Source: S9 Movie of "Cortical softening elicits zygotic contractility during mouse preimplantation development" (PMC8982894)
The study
The authors film living mouse embryos during the cleavage stages, looking for periodic waves of contraction of the actomyosin cortex, and test what influences them by changing cell size, drug treatment or expression of actin regulators.

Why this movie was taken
It tests extra Fmnl3, a formin (regulator of actin polymerization). One blastomere of a 2-cell embryo was injected with GFP-Fmnl3 mRNA; at the 4-cell stage two blastomeres express it and two, from the uninjected blastomere, serve as internal controls. Single panel. The opening image merges phase contrast (gray) with GFP-Fmnl3 (green), marking the expressing cells. Later frames are phase contrast overlaid with a subset of velocity arrows from Particle Image Velocimetry between consecutive images: magenta points upward, green downward. Green arrows are not GFP signal. Images every 5 s; a clock in seconds is printed, reading 585 s in the last frame. Scale bar 20 µm.

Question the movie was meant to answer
How do movements over time compare between blastomeres with and without GFP-Fmnl3?

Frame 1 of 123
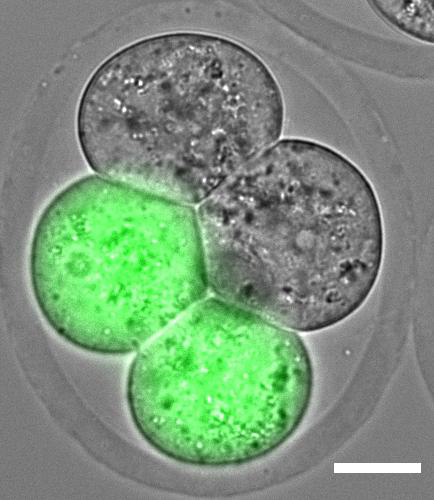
This is a 4-cell mouse embryo inside its zona pellucida, and each blastomere is bounded by an actomyosin cortex, a thin actin meshwork that myosin II pulls on. In later cleavage stages, notably the 8-cell stage, this cortex is known to contract in waves that recur roughly every one to two minutes. The timer is probably an excitable circuit like that of frog and starfish embryos, where active Rho builds actin that then shuts Rho off (PMC4905281). Fmnl3, a formin, nucleates and elongates actin filaments (PMC5364437), so extra Fmnl3 could change how readily the cortex becomes excitable. The experiment asks whether it makes these large, early blastomeres pulse, or instead stiffens and quiets them.

The two sister blastomeres that inherited the injected mRNA are making GFP-Fmnl3, while their two neighbours lack clear signal and serve as controls in the same embryo. The faint haze across the shared borders is probably out-of-focus light. The protein appears throughout the cytoplasm and fades smoothly toward the surface, with no obvious cortical enrichment, but about half of the signal is saturated, so this image cannot exclude a thin cortical pool.

All four cells have smooth, rounded free surfaces, with no cleavage furrow, bleb or protrusion visible. Deep notches where they meet show that the embryo has not compacted. Expressing and control cells look similar in shape, but a single frame cannot reveal whether either cortex is pulsing.

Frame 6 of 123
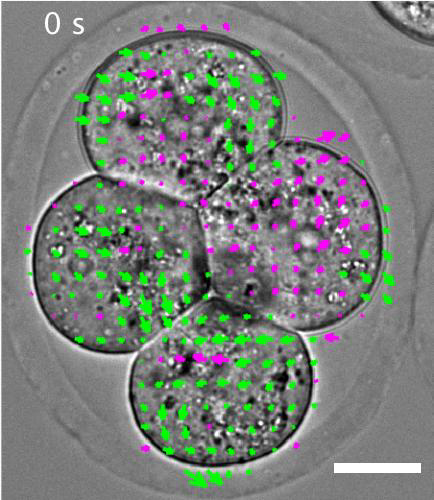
Cytoplasm is already shifting locally in all four blastomeres as tracking begins, in expressing and control cells alike. In the GFP-Fmnl3 cell that touches both controls, neighbouring granules move together toward its expressing sister; in that sister, much of the flow runs sideways. The control touching both expressing cells moves one way across most of its interior and the opposite way along part of its free edge. Such opposing directions argue against simple drift of the whole embryo. Local cortical tension could be pushing cytoplasm around, but organelle transport, slight cell rotation or tracking noise could contribute; a few vectors lie outside the cells.

No blastomere has visibly changed shape, and the contacts and smooth free surfaces persist, so any cortical deformation is small. The vectors are not clearly larger in either pair. They compare only two images 5 s apart, so this moment sets a baseline: a periodic wave would show as directions reversing repeatedly in the same place.

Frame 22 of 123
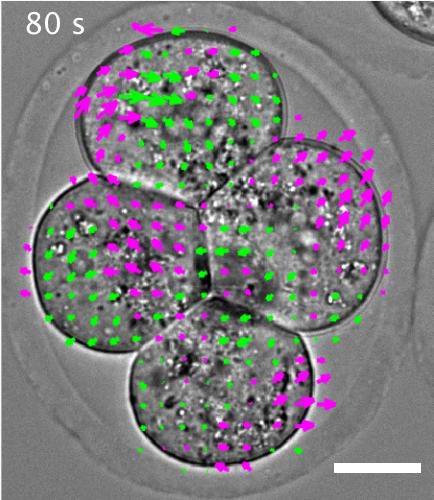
The control blastomere that touches only one expressing cell gives the first convincing sign of a local pulse. Its outer flank moves outward from about 40 to 65 s, then reverses by 80 s, pulling that edge and the adjacent cytoplasm inward. The cortex there was probably relaxing, then contracting, but a single reversal does not establish a period. The other control also reverses along its free surface, running one way at 40-65 s and back at 80 s.

The GFP-Fmnl3 cells mostly show weak, mixed motion after 40 s, although one bulges slightly outward on its free flank at 80 s, so their cortex is not inert. This could mean extra linear actin makes the cortex harder to deform, but that is still a guess.

At 25 s all four cells shift in the same direction while the zona around them stays still, so the whole embryo is probably rolling or being pushed inside its zona rather than drifting with the dish. Contacts and overall cell shapes persist, so these deformations remain small, only a few tenths of a micrometre.

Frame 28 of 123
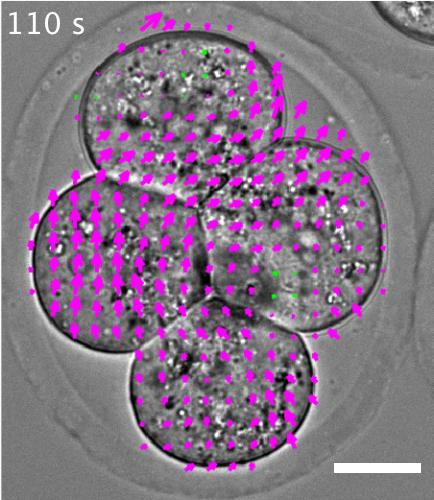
The control blastomere that touches only one expressing cell shows the clearest sign yet of a travelling cortical wave. Its outer flank keeps moving inward, but the strongest motion shifts along that flank toward the contact with its GFP-Fmnl3 neighbour between 80 and 105 s, then fades. At 110 s its opposite flank moves outward. A moving band of actomyosin contraction, displacing cytoplasm ahead of it, would explain this sequence, though the cortex itself is unlabelled and no full cycle has been seen.

The other control's free side reverses direction by 100 s, most strongly near the expressing cells. In the GFP-Fmnl3 pair, one cell's earlier bulge gives way to weak, mixed motion by 90 s. Its sister stays mostly weak until 110 s, when it moves almost as one block and becomes the fastest cell in the embryo. The other three shift the same way but more slowly and the zona stays still, so common drift cannot account for all of it. Its nearly uniform motion suggests that the cell is pushed or rolls rather than changes shape, though a contraction of its own is not excluded. A stiffer or less excitable cortex in the expressing cells remains possible but unproven.

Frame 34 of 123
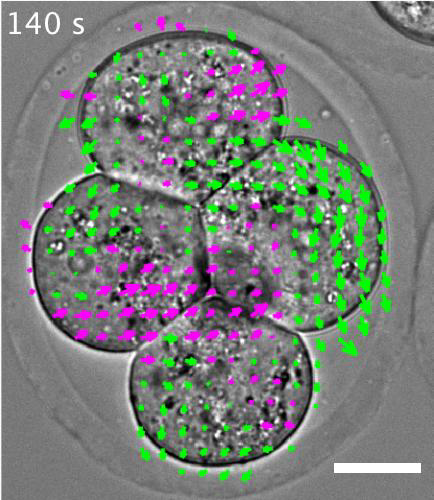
The two control blastomeres are now moving in a pattern that looks increasingly like recurring cortical contraction. In the control that touches only one expressing cell, the flank that had been pulled inward reverses: it starts outward weakly at 120 s, most strongly at 130 s, and at 140 s the opposite flank also bulges outward. With its earlier outward phase at 40-65 s, this flank has nearly completed one cycle in roughly 80 s, close to the known wave period, though one cycle is not yet a rhythm.

In the other control, the free side turns around at 130 s, and by 140 s most of its outer half sweeps along that surface while the region near its contacts stays weak. A travelling contraction would explain this.

The GFP-Fmnl3 cell touching both controls keeps moving as a block until about 130 s, some 0.3 µm in all: its free flank far from the first control is carried inward while the flank beside that control moves outward. It is as fast as the controls at 120 s, when all four cells share the direction, so pushing or rolling is plausible, but expressing cells are clearly not immobile. At 140 s it has opposing flows in its two halves, and its sister, weak at 130 s, moves slightly outward at its free end; weak intrinsic contractions remain possible.

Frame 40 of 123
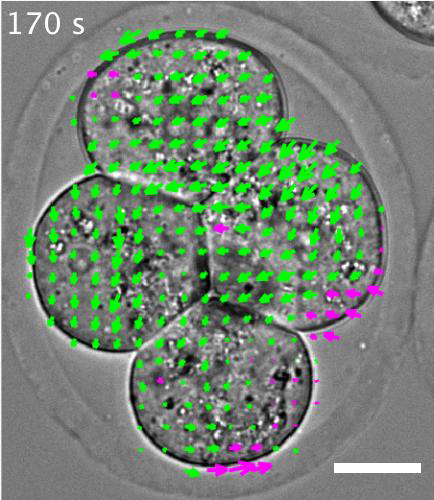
The control blastomere that touches only one GFP-Fmnl3 cell continues its contraction-like sequence, but not as a full cycle on every flank. Its outer flank, outward at 140 s, turns inward at 150 s, about 70 s after its previous inward turn, while cytoplasm streams toward the still outward-moving opposite flank. This setback is brief, only about 0.1 µm, and the outer flank moves outward again at 160-170 s. By 170 s the opposite flank moves inward, as expected if contraction travels across the cell.

In the other control, the flow along the free surface weakens by 150 s. Its flank beside the GFP-Fmnl3 cell bulges outward, then retracts at 160-170 s, so the reversal is local. The maps refresh about every 10 s, which limits timing.

The GFP-Fmnl3 cells are not still. One shows a strong interior stream at 160 s, away from its control neighbour, with little outer-edge motion; its sister flows toward its contacts at 150 s, then weakens. Neighbour pushing or weak intrinsic contraction could explain either. Much of the common shift at 170 s in three cells may be passive movement of the embryo inside its zona, which itself stays still.

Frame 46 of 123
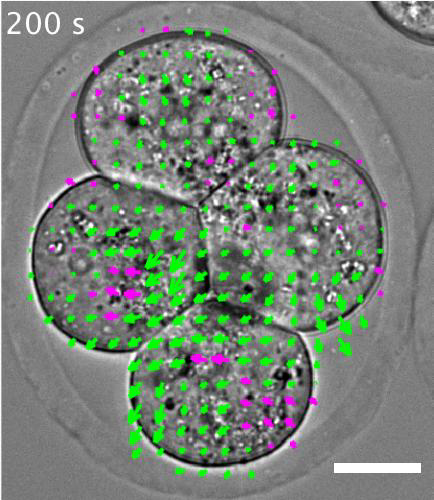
Cortical contraction in the control blastomeres continues to move from place to place. In the control touching only one GFP-Fmnl3 cell, the flank on the far side from the one that first pulsed is pulled inward most strongly at 180-185 s, while cytoplasm streams across and the first flank turns outward again. By 200 s this motion has faded, as expected if contraction gives way to relaxation. The other control's flank beside the expressing cell, pulled inward at 170 s, pushes outward strongly at 200 s, so its reversals recur too.

The GFP-Fmnl3 pair is weaker at 180-185 s but not quiet. One cell shifts its lateral flank outward at 190-195 s, then inward at 200 s as its opposite flank bulges. Its sister streams internally, away from the control contact, with little outer-edge motion. A common sideways shift and pushing by the neighbouring control could explain part of this. Still, the opposed flank motions hint at local contraction, weakening the idea that extra Fmnl3 silences the cortex.

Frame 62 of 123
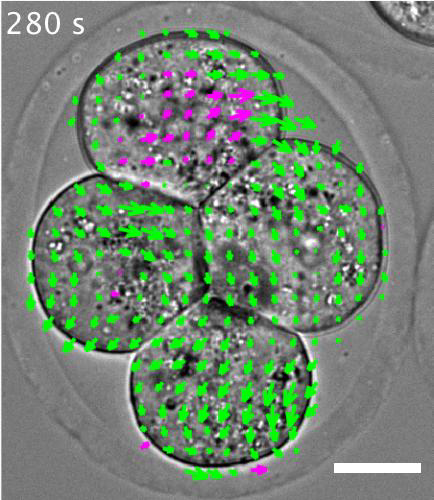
The control blastomere touching only one GFP-Fmnl3 cell passes through another contraction-like cycle. After a weak phase its first flank is pulled inward at 240 s, about 90 s after its last inward turn, and cytoplasm streams toward the cell contacts. At 255 s the opposite flank is drawn in strongly while the first turns outward; by 280 s that opposite flank bulges out again. This alternation, now recurring, supports a contraction travelling around the cortex. In the other control, strong motion runs along the free flank toward the expressing neighbour at 200-225 s. It reverses at 230-235 s, when that flank is drawn inward and cytoplasm streams toward the first control, then returns at 255-275 s, so this cell too has gone through a full reversal.

The GFP-Fmnl3 cells are weaker than the second control at 225 and 265 s. The stream crossing from the first control into one of them at 240 s suggests passive pushing. Both then shift one way at 255 s and largely back by 280 s, when most of the embryo moves similarly and they move at least as fast as the controls. Opposed movement of a cell's two flanks can then simply mean that the whole cell is carried along, so this episode neither proves nor excludes weak contraction in them.

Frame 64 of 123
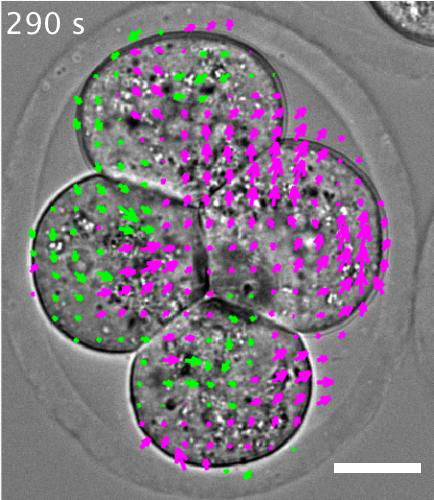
The control blastomere that touches both GFP-Fmnl3 cells reverses its flow by 290 s, probably because its cortex has contracted along the lower free flank. Cytoplasm that had moved toward its expressing neighbours now streams the other way, fastest just beneath that flank and again near the other control. The flow continues across the shared contact, so the other control is probably being partly pushed. That cell's flank, bulging outward at 280 s, has slowed, as expected late in a relaxation phase.

The GFP-Fmnl3 cells move less than the surging control, but about as much as the other control. One keeps a modest internal stream toward its contacts, while its outward lower-flank motion has faded. Its sister's strong common shift gives way to weak, mixed motion, but its flank near the control turns from inward to outward as part of its free end moves inward. Weak contraction or pushing by neighbours could explain that. The uneven reversal argues against drift alone.

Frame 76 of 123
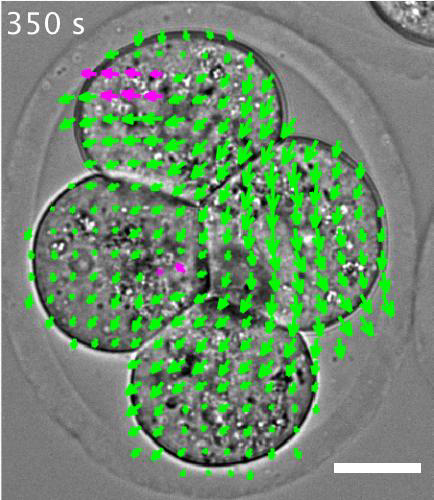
The control blastomeres keep up contraction-like reversals. In the one touching only one GFP-Fmnl3 cell, the flank nearest the other control bulges until about 310 s, and motion is weak at 320-330 s. By 340 s that flank is pulled inward, about 85 s after its last inward turn, and cytoplasm streams to the opposite flank, which bulges outward by 350 s. The second control's cytoplasm runs toward the first control until 330 s while its lower flank draws in, nearly stalls at 340 s, then reverses strongly as that flank bulges out, probably as cortical tension shifts around the cell.

The GFP-Fmnl3 cell touching both controls draws its free flank inward at 300 s, then moves only weakly. Its sister does the opposite of staying quiet: the flank nearest the control bulges outward steadily from 290 to about 345 s, by roughly 0.6 µm, as far as control flanks move, while its far side is drawn in. It then turns inward at 350 s. All four cells share the 350 s shift, so pushing contributes there, and the controls move fastest. Extra Fmnl3 therefore does not prevent a large deformation, though this one is slow and sustained.

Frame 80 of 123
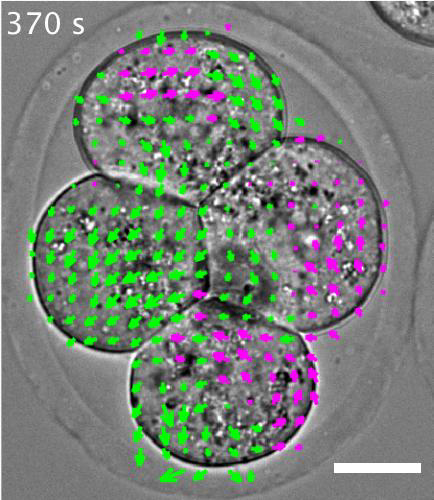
The control blastomeres swap contracting and relaxing flanks again. In the control touching only one GFP-Fmnl3 cell, the flank nearest the other control stays drawn inward through 365 s but weakens. By 370 s it eases outward while the opposite flank turns inward and cytoplasm streams back between them. The other control's lower flank keeps bulging to 365 s as its main stream slows, then retracts weakly by 370 s, about 80 s after its inward turn near 290 s. Both fit a cortical contraction that travels and recurs.

The GFP-Fmnl3 cells are not weaker here. In the one touching both controls, cytoplasm streams strongly away from the second control at 360-370 s, with little free-edge motion; the flow is continuous with that control's border region, so pushing is likely. Its sister slowly draws in the flank that had bulged until 345 s, by about 0.2 µm up to 365 s; at 370 s the lower opposite flank pushes out. Drift alone cannot produce that, so local contraction is plausible, and "dampened" should be read as an average tendency, not a constant difference.

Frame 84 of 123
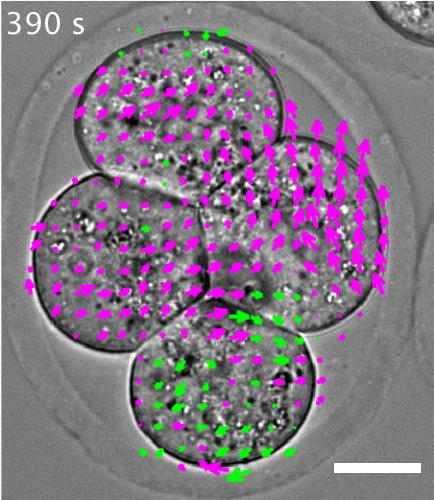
The contraction-like cycles in the two control blastomeres now peak one after the other. In the control touching only one GFP-Fmnl3 cell, the flank opposite the other control is pulled in harder by 380-385 s and cytoplasm streams fast across the cell. This comes about 30-40 s after the other flank contracted, roughly half a cycle, and the flow has eased by 390 s. In the second control, the weak retraction seen at 370 s pauses, then cytoplasm surges toward the first control at 390 s and its upper free flank pushes outward, reversing the flow of about 350 s. Tension rising in its lower cortex probably drives this.

In the GFP-Fmnl3 cell touching both controls, the earlier stream fades by 380 s and reverses modestly at 390 s; shared motion with the controls suggests pushing or drift. Its sister's opposed flank motions give way to a weak shift, then mixed flow, without a clear new pulse. This again favours reduced deformation.

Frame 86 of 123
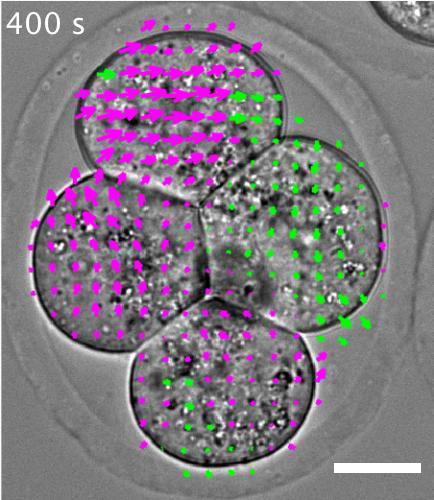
The first control, which touches only one GFP-Fmnl3 cell, renews its contraction-like stroke. The flank away from the other control is drawn inward and cytoplasm streams fast across the cell by 400 s, in the same direction as before the lull at 390 s. That flank has now been mostly inward since about 370 s, so this looks like a continued contraction phase rather than a new cycle.

The second control's surge has ended. Its cytoplasm drifts weakly back and its lower free flank eases outward, as expected if tension there is relaxing.

The GFP-Fmnl3 cell touching both controls now streams moderately toward the first control and its free flank beside that cell pushes outward, so it outpaces the relaxing control. Local contraction or pulling by the neighbour could explain this. Slight embryo rotation would also suit these three cells, but the GFP-Fmnl3 sister stays weak and mixed, so rotation alone is insufficient. The expressing cells are less active on average, not always.

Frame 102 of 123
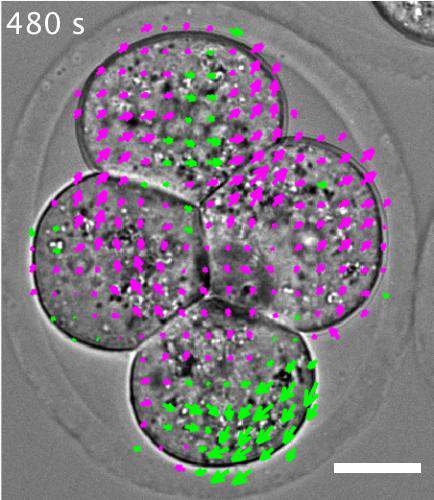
The two controls go through another contraction-like cycle, but the clearest local motion at the end belongs to a GFP-Fmnl3 cell. In the first control, the long inward phase of the flank away from its control neighbour lasts to 415 s. Cytoplasm streams across the shared contact, and the second control's contents surge toward its lower free flank, which bulges outward. All four cells are then weak at 425 s. At 430 s the first control turns around strongly: the flank near the other control is drawn inward and the contents move to the opposite flank, which pushes outward until 455 s and turns weakly inward by 480 s. The second control's flow is reversed by 480 s, about 90 s after its surge at 390 s.

The GFP-Fmnl3 cell touching both controls shows mostly modest shifts, largest with the 430 s turn, when it is probably pushed. In its sister, the flank nearest the control bulges outward again until about 435 s, then turns inward from 450 s and most sharply at 480 s, as cytoplasm moves toward its free pole. The rest of the embryo then moves the other way and its contacts barely move, so drift or pushing is unlikely. With the earlier outward phase near 290-345 s, this flank has alternated slowly, roughly every 100 s, so local contraction persists with extra Fmnl3.

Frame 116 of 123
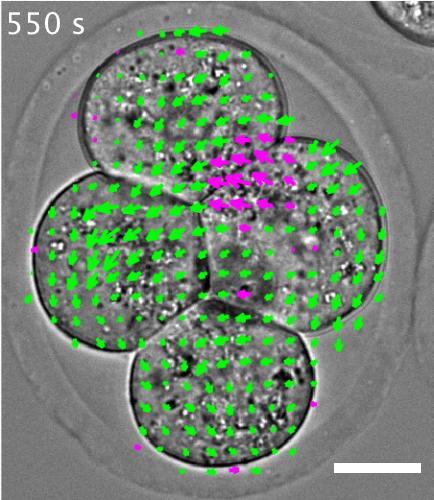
The controls keep reversing, and the GFP-Fmnl3 sister's pulse is followed by a turnaround. In the second control, which touches both expressing cells, the upper free flank bulges outward to 490 s, then is pulled inward strongly at 515 s, probably by cortical contraction. Its cytoplasm streams back by 525 s, and the flank turns inward again at 550 s, only about 35 s later, so the timing is less regular than the earlier 80-90 s cycles. The first control pushes its free flank outward at 525-540 s, then moves back.

The GFP-Fmnl3 sister's free pole keeps bulging until 515 s. By 540 s the flank drawn inward at 480 s moves outward while cytoplasm crosses from the opposite side, as expected if tension has shifted. The other GFP-Fmnl3 cell is nearly still at 525-540 s, then streams strongly at 550 s with little edge motion. Shared shifts at 505 and 550 s suggest drift or pushing contributes. Extra Fmnl3 clearly does not abolish deformation here.

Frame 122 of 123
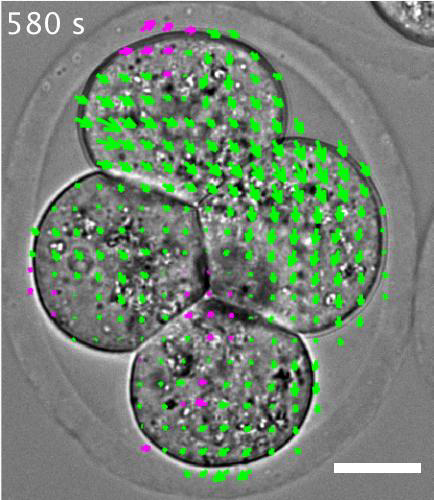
The first control, touching only one GFP-Fmnl3 cell, reverses once more. Its free flank beside that cell pushes strongly outward at 560-565 s as cytoplasm streams toward it, and by 580 s it is drawn inward and the stream turns back. This is about 100 s after its last clear inward turn, close to earlier cycles, and probably reflects cortical relaxation followed by contraction. In the second control, motion toward the first gives way by 570 s to flow toward its lower free flank, which bulges outward, then weakens at 580 s while its upper half still streams that way.

The GFP-Fmnl3 cell touching both controls follows the common shifts at 560 and 570 s, suggesting passive pushing or rolling, then is nearly still at 580 s. Its sister shows only weak, mixed motion after 560 s, so its earlier pulse is not clearly repeated.

Over the whole recording, control cells do not reverse more often; their free surfaces change shape about twice as much, and more of that change falls at wave-like periods of one to two minutes. Extra Fmnl3 accompanies weaker deformation with slower or shared movements, perhaps by stiffening the cortex, though stiffness is unmeasured and this is one embryo.

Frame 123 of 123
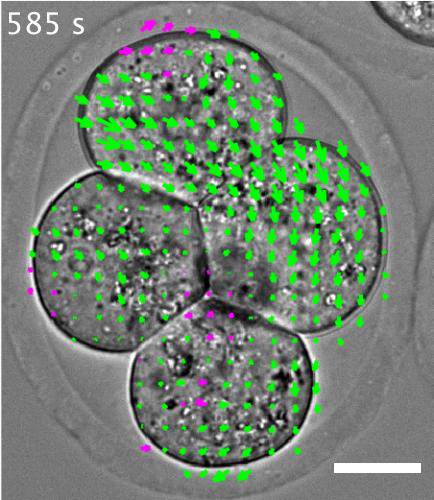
The controls' last stroke continues through these 5 s. The velocity map is the one also shown at 580 s, but it describes the movement between those two images, so the first control's stream and the flow in the upper half of the second are still running, while the GFP-Fmnl3 cells stay weak. No outline has visibly changed, because even a contracting flank moves only about a tenth of a micrometre in that time.

The comparison rests on the earlier reversals. In the controls, flanks repeatedly bulge and are drawn in, consistent with actomyosin contraction travelling around the cortex. The GFP-Fmnl3 cells keep the same rounded shapes and contacts and on average deform less. They are not silent: one shifts largely as a block, often together with its neighbours, and the other made slow flank excursions after 290 s as large as those of the controls. Extra actin filaments probably raise cortical tension or stiffness, so that myosin pulses deform the surface less; a less excitable cortex would look similar. Measuring surface tension, and imaging actin and myosin, could separate these explanations.

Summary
Each blastomere of this uncompacted 4-cell embryo is enclosed by an actomyosin cortex. When a patch contracts, it draws the surface inward and pushes cytoplasm elsewhere; when it relaxes, the surface bulges again. From about 40 to 110 s, a control flank moved outward and then inward, and the opposite flank was drawn in at 170-190 s. Similar alternation recurred around 240-280, 340-400 and 430-480 s, and up to 580 s. The other control reversed repeatedly too, including a brief reversal at 230 s. Timing was irregular: one flank cycled about every 80-110 s, its opposite made slower excursions of about 95-170 s, and one reversal took only about 35 s. Surfaces moved by only about 0.2-0.7 µm. This fits contraction travelling around the cortex, inferred from movement because actin and myosin are unlabelled.

The GFP-Fmnl3 blastomeres were quieter on average, not silent. One moved largely as a block, fastest of all four cells at 110 s, often with its neighbours. Its sister bulged one flank by about 0.6 µm at 290-345 s, partly retracted it, bulged again until 435 s and drew it in by 510 s. No cell divided, and contacts and overall shapes persisted.

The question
Partly answered. Both groups move and reverse about equally often. Overall speed is only about 15% lower in GFP-Fmnl3 cells, but once whole-cell shifts are removed their free surfaces change shape roughly half as much, and a smaller share of that change falls at periods of about 60-125 s (about 0.2 against 0.4). Frames 34 and 64 (140 and 290 s) show strong, opposite flows in the control touching both expressing cells, and frames 22-62 show alternating flanks in the other. Frame 28 (110 s) and frames 70-102 (320-480 s) show strong movement in the expressing pair. The zona stays still, so dish drift is not the cause of shared shifts, but rolling inside it and neighbour pushing blur the contrast. One embryo of 585 s, without a GFP-only control, cannot establish a period or attribute the difference specifically to Fmnl3.

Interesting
1. Flow crosses the contact between the two controls (290 and 400-415 s), and their movements sometimes peak in succession (380-390 s). One contracting cell may push its neighbour, or even help time its contractions. Pushing is fairly likely; shared timing is speculative. Separating the blastomeres, or ablating one cell's cortex, would test this.

2. Control movement is often strongest along free surfaces and weak near contacts with expressing cells (140 s). In other embryo work, adhesion lowers cortical contractility at contacts; here, a stiff neighbour could also restrain them. Confidence is moderate. Live myosin and actin reporters, with E-cadherin blocked, would help.

3. The two expressing sisters differ: one makes large, slow flank excursions after 290 s, while the other mostly shifts as a whole. Full-length FMNL3 is held inactive until Cdc42 releases it (PMC5364437), so equal expression need not mean equal cortical activity; different neighbours could also explain this. Confidence is low. Opening-frame fluorescence is mainly cytoplasmic and partly saturated, so comparing cortical GFP-Fmnl3, surface tension and pulse strength cell by cell across many embryos would test it.

